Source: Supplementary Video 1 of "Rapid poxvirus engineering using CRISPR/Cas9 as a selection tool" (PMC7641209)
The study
The authors deliver Cas9 protein loaded with guide RNAs (gRNAs) into cultured human 293A cells infected with vaccinia virus, and examine what this does to the virus.

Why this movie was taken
To follow a mixed virus population live. Parent virus VACV-mCh (carrying mCherry, red) was first recombined conventionally with plasmid pSC11-Venus, designed to replace mCherry with Venus (green). The progeny were put on fresh cells pre-transfected with Cas9/gRNA. Three labelled panels, left to right: TK-gRNA (no target site in this viral genome), A23R-gRNA (targets a viral gene away from the swapped site), mCh-gRNA (targets mCherry). Red and green are overlaid on grey transmitted-light images of the cells. IncuCyte S3 imaging; the printed clock gives hours post-infection (hpi), 02:00:00 to 71:20:00 in the frames seen. Methods state 20 min intervals, but the step in this file is uncertain. Scale bar length is not stated for the video (200 µm in the related figure).

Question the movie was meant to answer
How do red and green fluorescence and the state of the cells change over about three days with each gRNA?

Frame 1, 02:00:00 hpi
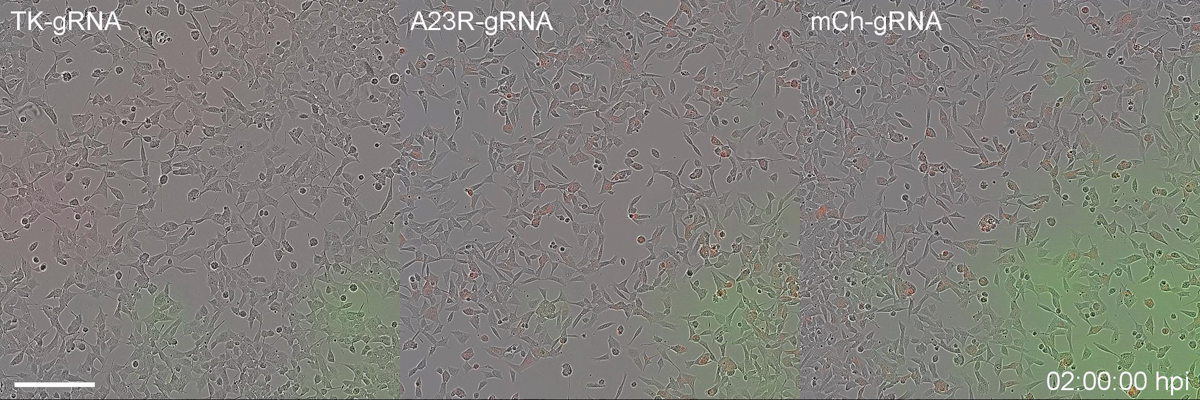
Human 293A cells are hosting a mixed vaccinia population: mostly parent virus carrying mCherry, probably, plus rarer recombinants in which Venus has replaced it. Vaccinia keeps its DNA out of the nucleus. The incoming core transcribes early genes, then the genome is copied in cytoplasmic factories, late genes are expressed and new virions spread to neighbouring cells. mCherry and Venus therefore report which genome is being expressed where.

The cells were preloaded with Cas9, and the guide decides which genomes can be cut. TK-gRNA matches neither virus, so both should be free to grow. A23R-gRNA should match both, whereas mCh-gRNA should match only the parent. The movie asks whether cutting restrains matching genomes and lets Venus virus emerge.

At 2 hpi infection has barely begun. In all three panels most cells are still attached, spread and spindle-shaped or polygonal, with gaps between them; the scattered round cells could be dividing, dying or stressed by transfection. Weak red signal marks some cells, more in the A23R and mCh panels, and is strongest in granular clumps. It may be early mCherry, protein carried in with the inoculum or autofluorescence. The green haze ignores cell outlines, so it is background rather than Venus. No spreading focus of infection is visible yet.

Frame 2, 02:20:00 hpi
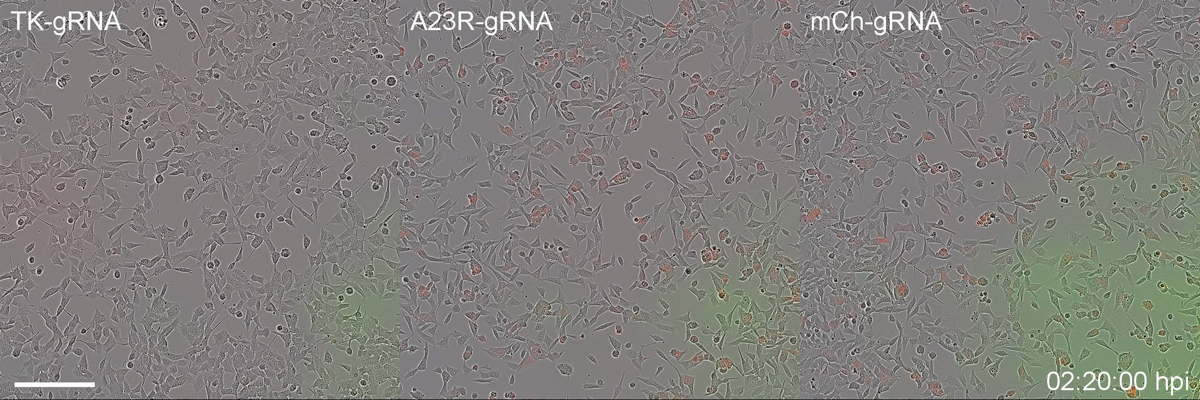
The cells are still behaving much like uninfected ones, and infection has not yet visibly altered them. In the mCh-gRNA well, one round cell now holds two dark bodies within a single outline, probably a division in progress, while a nearby round cell has flattened into a spindle. At least some of the rounding is therefore reversible or mitotic rather than virus-induced death.

The red signal is slightly stronger in scattered cells of the A23R and mCh wells, still patchy and brightest in granular clumps. Early viral transcription and mCherry maturation could produce this by now, but one 20 min step cannot exclude autofluorescence, inoculum protein or a small focus change. The TK well, where no genome should be cut, remains almost without it, so this difference probably does not reflect Cas9 restraint of replication. The green haze has weakened without resolving into cells, which supports calling it background. No Venus-positive cell or spreading focus is evident.

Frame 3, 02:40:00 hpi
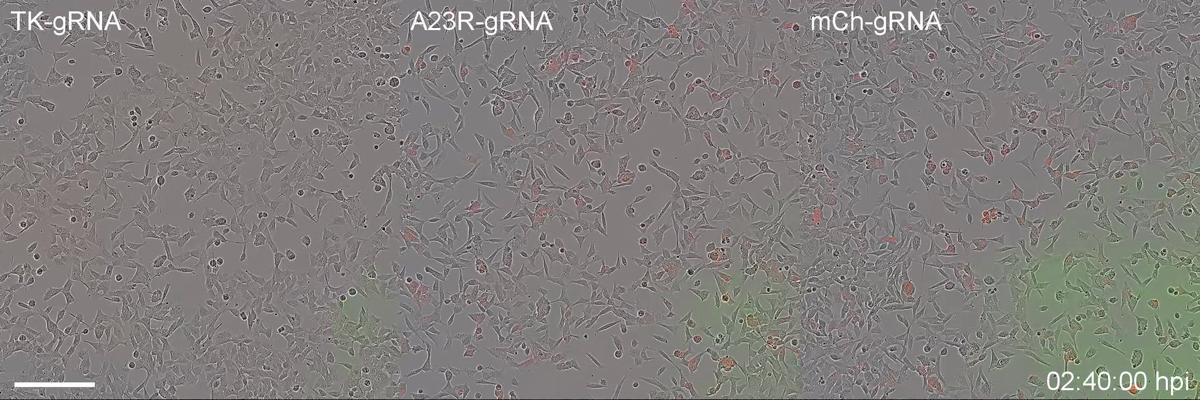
The cells are still remodelling individually, before any visible wave of infection. In the mCh-gRNA well, the compact round cell with two dark bodies is gone, and an elongated, spread cell lies at about the same place. This fits late mitosis followed by re-adhesion, though a 20 min gap does not allow certain tracking and only one likely daughter is clear. Nearby, a cell that seems to have been elongated is now round with a ruffled edge. In other work, the vaccinia protein F11 triggers contraction and blebbing from 2 h after infection, through RhoC and ROCK rather than RhoA (PMC5425256), but division, transfection stress or ordinary migration could do the same here.

Red signal persists in many of the same cells and clumps without a clear rise or spread, so the slight increase noted earlier is not yet a trend in mCherry expression. The green haze has faded further over cells and bare gaps alike, again pointing to background. No Venus-positive cell is evident, and the wells show no guide-specific effect yet.

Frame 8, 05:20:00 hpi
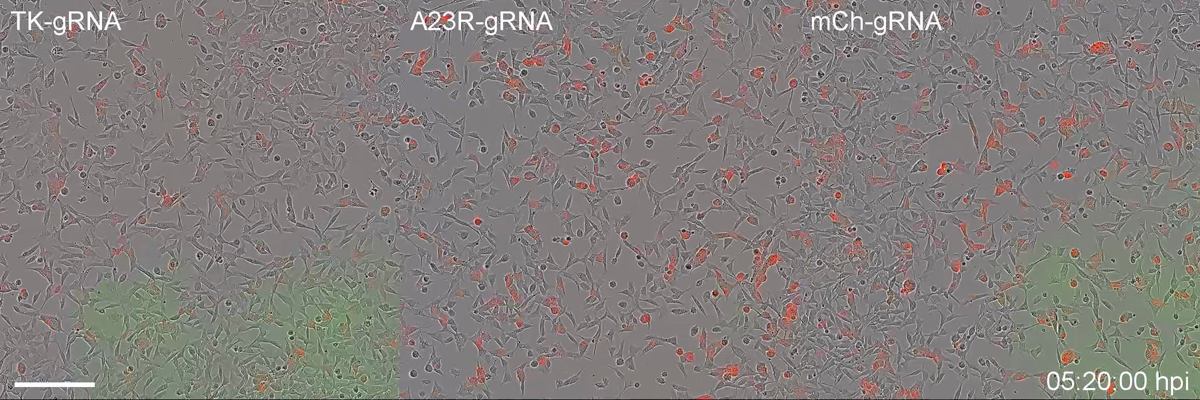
The first infected cells are now clearly making mCherry, so parent-type genomes are being expressed in all three wells. The reporter rises step by step from about 3:40 hpi and fills whole rounded or spread cells, which static autofluorescence or inoculum protein would not explain. Some of the weak earlier signal was therefore probably early mCherry. The positive cells are scattered rather than in expanding foci, which suits first-round infection; in other work, vaccinia at this age is moving from early expression into DNA replication and late expression.

The TK well lags: its scattered positive cells emerge mainly from 4:20 hpi, although neither genome should be cut there. Unequal virus dose or transfection effects could explain this. The brightening in the mCh well shows that Cas9 has not blocked all parent expression, perhaps because cores shield DNA during early transcription. Many cells look more spindle-shaped, possibly from virus-induced contraction. The shifting green haze still ignores cell outlines, so Venus remains undetected.

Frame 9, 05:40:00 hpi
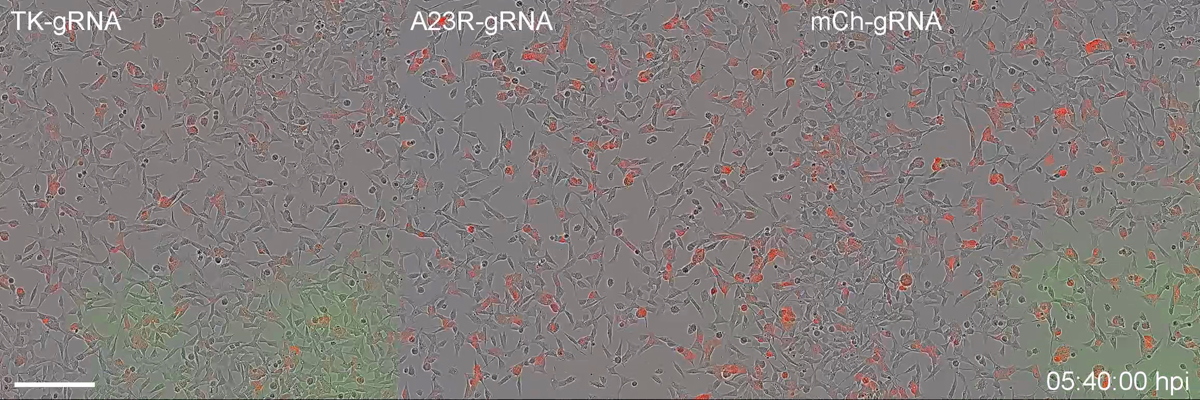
Infected cells are still accumulating mCherry while they pull in and reshape. The labelled area grows slightly in the A23R and mCh wells during these 20 min and about doubles in the TK well, which is catching up from its late start. In the mCh-gRNA well, an angular, two-lobed mCherry-positive cell becomes rounder, and a nearby triangular one narrows, while a long spindle-shaped neighbour barely changes. Vaccinia-driven loosening of adhesion and actomyosin contraction could explain the rounding. However, weakly labelled or unlabelled cells around them also shift their processes, so ordinary migration or transfection stress remains possible.

The newly visible cells are scattered, with no ring of positive neighbours around a source. That fits a first round of infection in which more of the original hosts cross the detection limit, rather than spread. The continuing rise does not by itself show that parent genomes escape cutting, because early transcripts can be made inside the core and mCherry can outlast the DNA that encoded it. The TK well still has fewer bright cells. No convincing Venus-positive cell has appeared, so there is no sign yet of recombinants emerging.

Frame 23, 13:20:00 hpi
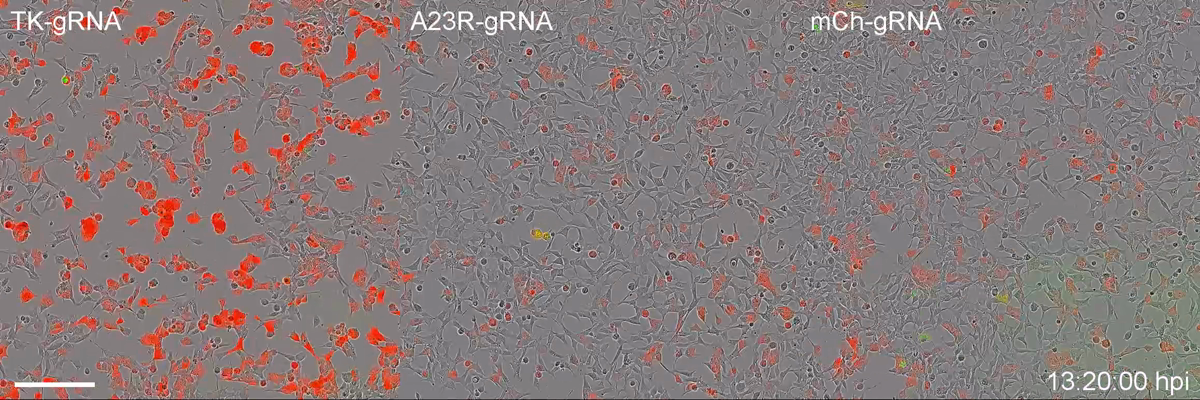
Uncut virus has now broken away from the restrained populations. In the TK well mCherry climbs to about 11% of the field by 9:40, then accelerates to about 25% by 13:20, when many cells are intensely labelled and have rounded or pulled into clumps, opening bare gaps. Replicated genomes probably supply many new templates for mCherry, while infection loosens adhesion and drives contraction. The well's early lag has thus reversed.

In the A23R and mCh wells, mCherry also keeps rising at first, from about 5% of the field to 9–11% at roughly 9:40–10:40. It then falls by nearly half by 13:20, while most cells stay spread. This suggests early expression without sustained genome amplification, with the protein then degraded, diluted by division or lost with dying cells. Cas9 probably cuts genomes once they leave the core. Loss of A23R could add to this, because its deletion blocks intermediate and late expression but spares early expression and DNA replication (PMC5461411).

Discrete Venus signal finally appears: in two mCherry-positive cells of the mCh well from about 7:00, with several cells by 13:20, and in a few cells elsewhere. Cells with both reporters probably reflect coinfection or unresolved recombinants. Selective Venus spread is not yet established.

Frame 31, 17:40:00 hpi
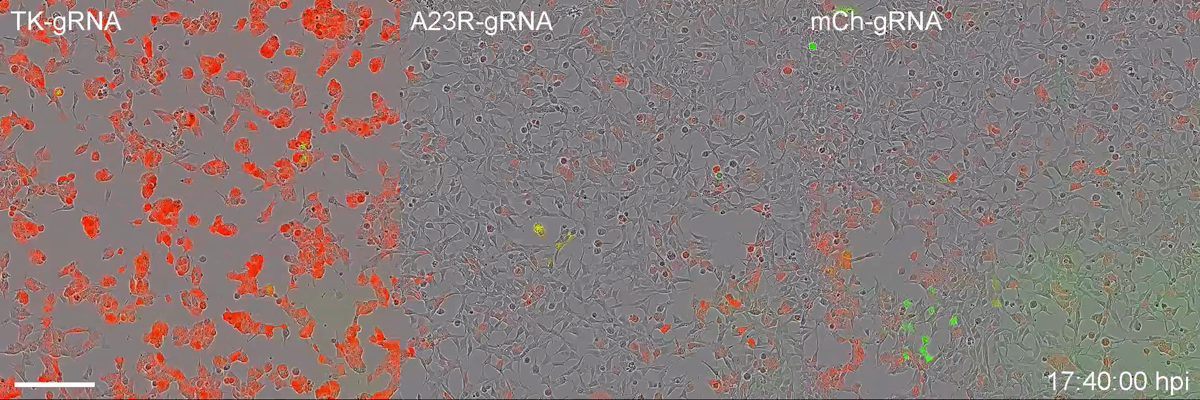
Venus virus now appears to be spreading locally in the mCh-gRNA well: one or two Venus-positive cells become a group of several by 15:00, then about ten, brighter, by 17:40. Many show little mCherry, as expected for recombinants that have lost the mCh-gRNA target. Their clustering suggests that new virions infected neighbours, although delayed expression in cells infected earlier remains possible. mCherry stays mostly weak elsewhere in this well, but a patch near the Venus focus shows that parent-type restraint is incomplete.

In the TK well, most previously unlabelled cells gain mCherry and then contract into clumps, probably as progeny virus starts a second round. Few unlabelled spindle-shaped cells remain. Venus strengthens inside one mCherry-rich clump without forming a separate focus, so uncut parent virus still dominates the available hosts.

Most A23R-gRNA cells remain spread and weakly labelled. One small doubly labelled group gains a few neighbours, perhaps through locally ineffective cutting or an escape mutation.

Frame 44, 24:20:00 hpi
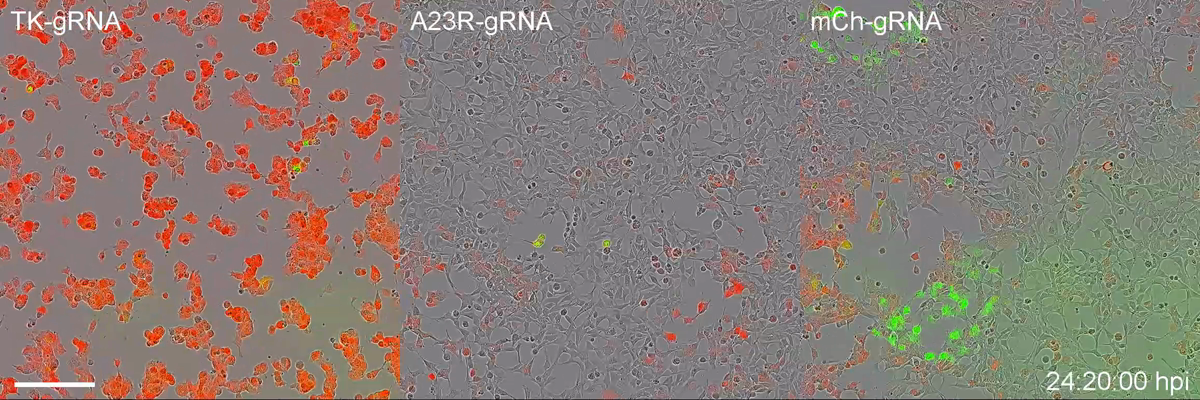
Venus virus is now forming plaque-like foci in the mCh-gRNA well. The original group of about ten cells gains only a few members until about 20:40, then expands outward to several dozen by 24:20. A second focus near the well's edge grows from a couple of cells into a broad arc. This stepwise outward growth is better explained by new rounds of neighbour infection than by delayed expression. The foci remain largely free of mCherry, as expected if recombinants escape cutting. Cells contract away beside the lower focus, widening a bare gap. The mCherry patch across that gap also grows, nearly doubling its labelled area and reaching along the gap's rim, with some doubly labelled cells. Parent virus is therefore probably spreading locally here, even though scattered mCherry keeps fading elsewhere in the well.

TK-gRNA cells have few fresh hosts left. mCherry stays near its plateau while cells pull into tighter clumps and lose processes; Venus brightens inside clumps without spreading.

The A23R-gRNA monolayer stays mostly spread, with sparse mCherry. Its doubly labelled group shrinks to about two separate cells, so the local spread suggested earlier was not sustained.

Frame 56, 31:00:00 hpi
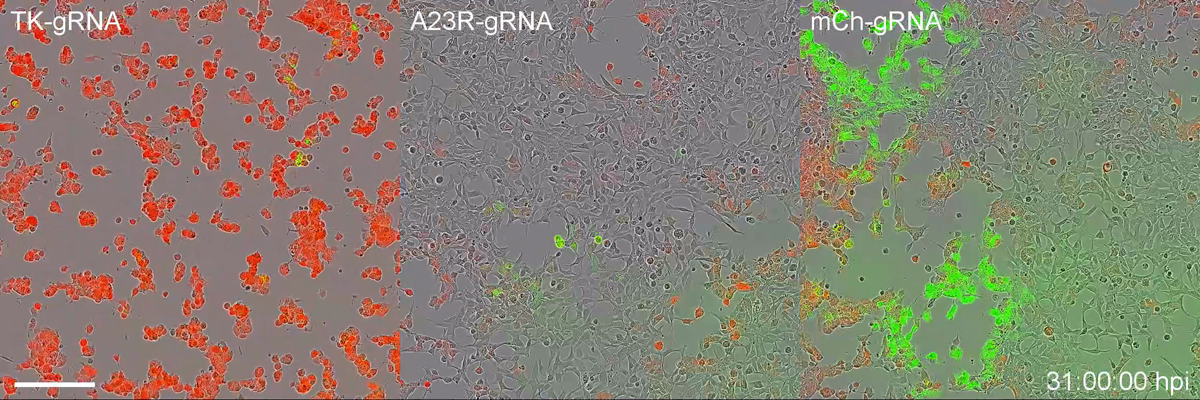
In the mCh-gRNA well, Venus virus is taking over neighbouring cells faster, and its foci are starting to destroy the monolayer. The labelled area roughly triples or more in this interval. The upper focus thickens and moves inward; from about 27:40 a separate Venus patch brightens along the mCherry-labelled border between the foci, and by 31:00 the two nearly join. That patch probably grew from virus seeded ahead of the front, or from doubly labelled cells already there. The lower focus also expands, while its older interior opens into bare gaps ringed by bright cells, as expected when infected cells contract and lose adhesion. Most distant cells stay spread, so susceptible hosts remain. mCherry persists beside the foci, so enrichment of Venus virus is strong but incomplete.

TK-gRNA cells are past their mCherry peak: the labelled area falls by about a seventh as they round up and contract, and Venus stays confined to a few clumps. Host exhaustion probably limits recombinant spread.

The A23R-gRNA monolayer largely holds, but a bare gap opens at its upper edge, bordered by mCherry-positive cells, an early local sign of parent virus damage. Faint Venus appears in a few additional cells only at 31:00, when background haze also rises, so renewed spread is uncertain.

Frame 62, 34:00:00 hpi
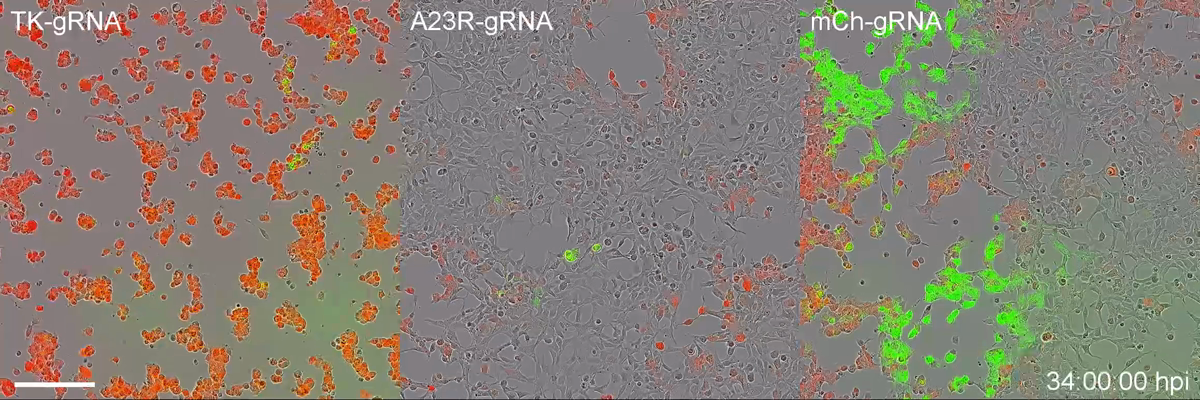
In the mCh-gRNA well, Venus virus keeps advancing while the cells behind its front pull apart. In the upper focus, a continuous sheet of Venus-positive cells thins from about 32:20 and has torn into two clumps by 33:40, as if contraction had overcome weakened adhesion. Fainter Venus now marks still-spread cells on the inner margins of both foci, probably newly infected hosts early in reporter accumulation. The foci have not merged: the cells linking them are retracting into thin strands, so virus may have to cross bare gaps there. The mCherry-rich patch survives beside them, its cells more rounded and some doubly labelled. On the far side of the well, away from Venus, more cells become mCherry-positive beside a bare gap, so parent virus is probably active there too.

Most of the A23R-gRNA monolayer still holds, but the gap at its upper edge widens and more mCherry-positive cells line it. The faint extra Venus seen at 31:00 mostly fades with the haze, leaving two clearly positive round cells, so renewed spread is not supported.

TK-gRNA clumps change little beyond slow contraction. Venus brightens slightly within the same few clumps; the wider shift in hue follows haze that also covers bare gaps and does not show new expression.

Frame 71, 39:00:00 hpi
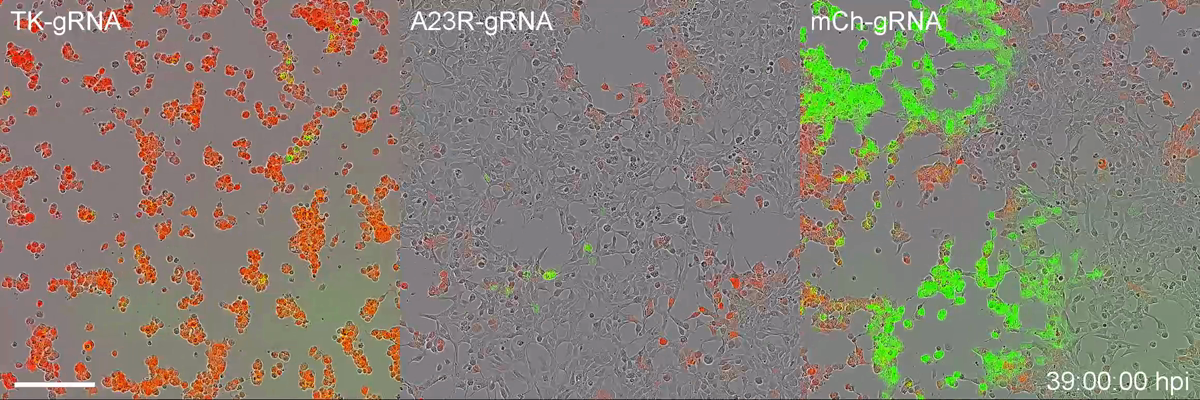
The upper Venus focus in the mCh-gRNA well is maturing into a plaque, with infection moving outward as its centre empties. Venus-positive cells inside it draw into clumps and thin strands, so the small opening at 34:00 widens. By 37:40 a nearly continuous arc of positive cells lines its outer side, and it thickens by 39:00. The lower focus also reaches more spread cells beyond its rim, still dimmer than the contracted cells behind them. This gradient fits recent infection ahead and advanced cytopathic change behind, though some contracted cells may simply concentrate the reporter. Continued advance suggests this virus is not effectively restrained by the guide. Neighbouring mCherry-rich cells retract, widening the gap between the foci. On the far side of the well, mCherry-positive groups enlarge and contract around a bare area that holds no Venus, so parent virus is probably spreading there as well.

In the A23R-gRNA well, the brightest Venus cell shifts position and a few dim, partly doubly labelled cells become clearer beside it from about 35:40. Limited spread or delayed expression could explain this. mCherry keeps building around the upper gap, while most of the monolayer holds. TK-gRNA clumps barely change, consistent with exhausted hosts.

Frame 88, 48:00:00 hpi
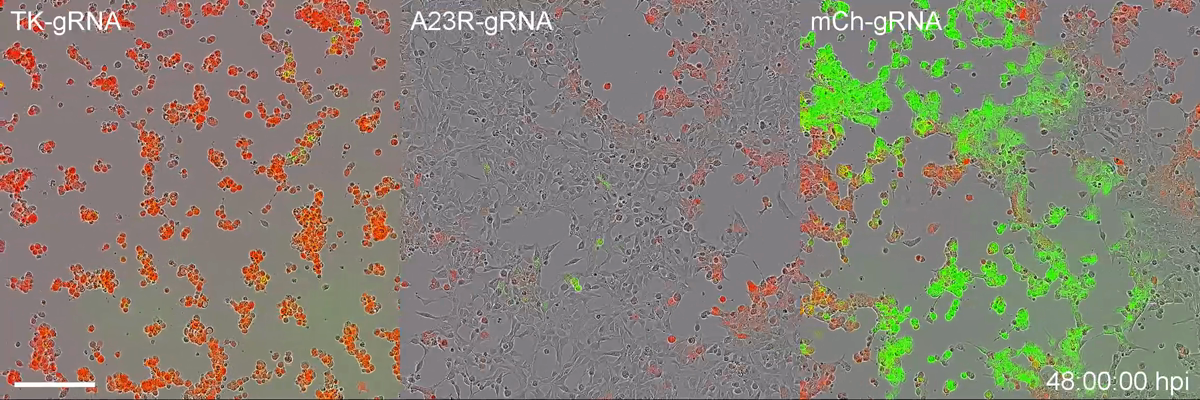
In the mCh-gRNA well, Venus virus is using the remaining monolayer between its foci as a route. From the upper focus, Venus first appears in still-spread cells along the inner margin. It then thickens stepwise toward the lower focus, and by 46:20–48:00 positive cells reach the mCherry-rich strand leading to it. The foci are therefore now almost joined by living cells, despite the retraction noted at 34:00. This directional filling-in fits continued cell-to-cell infection.

Cytopathic change follows: the upper ring breaks into clumps, while the lower focus's outer network retracts into rounded islands, widening bare gaps. A new Venus cluster forms at the edge of the surviving monolayer. Parent virus is spreading too: on the far side of the well, mCherry moves into still-spread cells and its labelled area grows by more than half, while older patches contract. The remaining hosts are thus being entered from both sides.

In the A23R-gRNA well, the few Venus cells shift and dim without recruiting a growing focus, weakening the case for spread at 39:00. mCherry slowly gains ground around the upper and lateral gaps, which widen as labelled cells contract, but most of the monolayer holds. TK-gRNA clumps shrink only slightly further.

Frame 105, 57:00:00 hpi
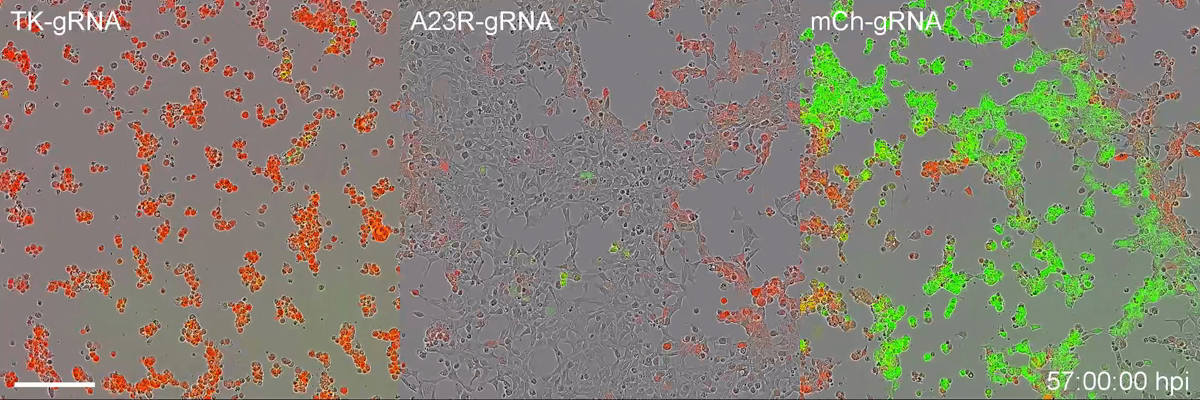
In the mCh-gRNA well, Venus virus is consuming the last spread cells between the foci and the far mCherry-labelled patch. Venus in this strip rises from faint to strong, most clearly from about 51:00. The small cluster noted at 48:00 opens into a ring by 51:00, then pulls into strands, so contraction soon follows expression. The mCherry patch tightens into cords, with limited but increasing overlap along its border. Interference between infections may keep many cells single-labelled: in other work, vaccinia proteins A56 and K2 inhibit entry of a second virus (PMC3709573). Late-stage cells may also simply express little new reporter. The strand between the foci is not exclusive: Venus fills it and many of its cells carry both reporters. By about 55:20 it has narrowed to a fine thread, so the near-join at 48:00 was mostly temporary.

In the A23R-gRNA well, bare gaps widen slowly around contracting, brighter mCherry groups, while the few Venus cells found no growing focus. By 57:00 weak mCherry also marks still-spread cells along the opposite side of the monolayer. Restraint is probably leaking, perhaps as delivered Cas9 protein decays or escape mutants arise; transfection stress could also contribute. TK-gRNA clumps shrink slightly.

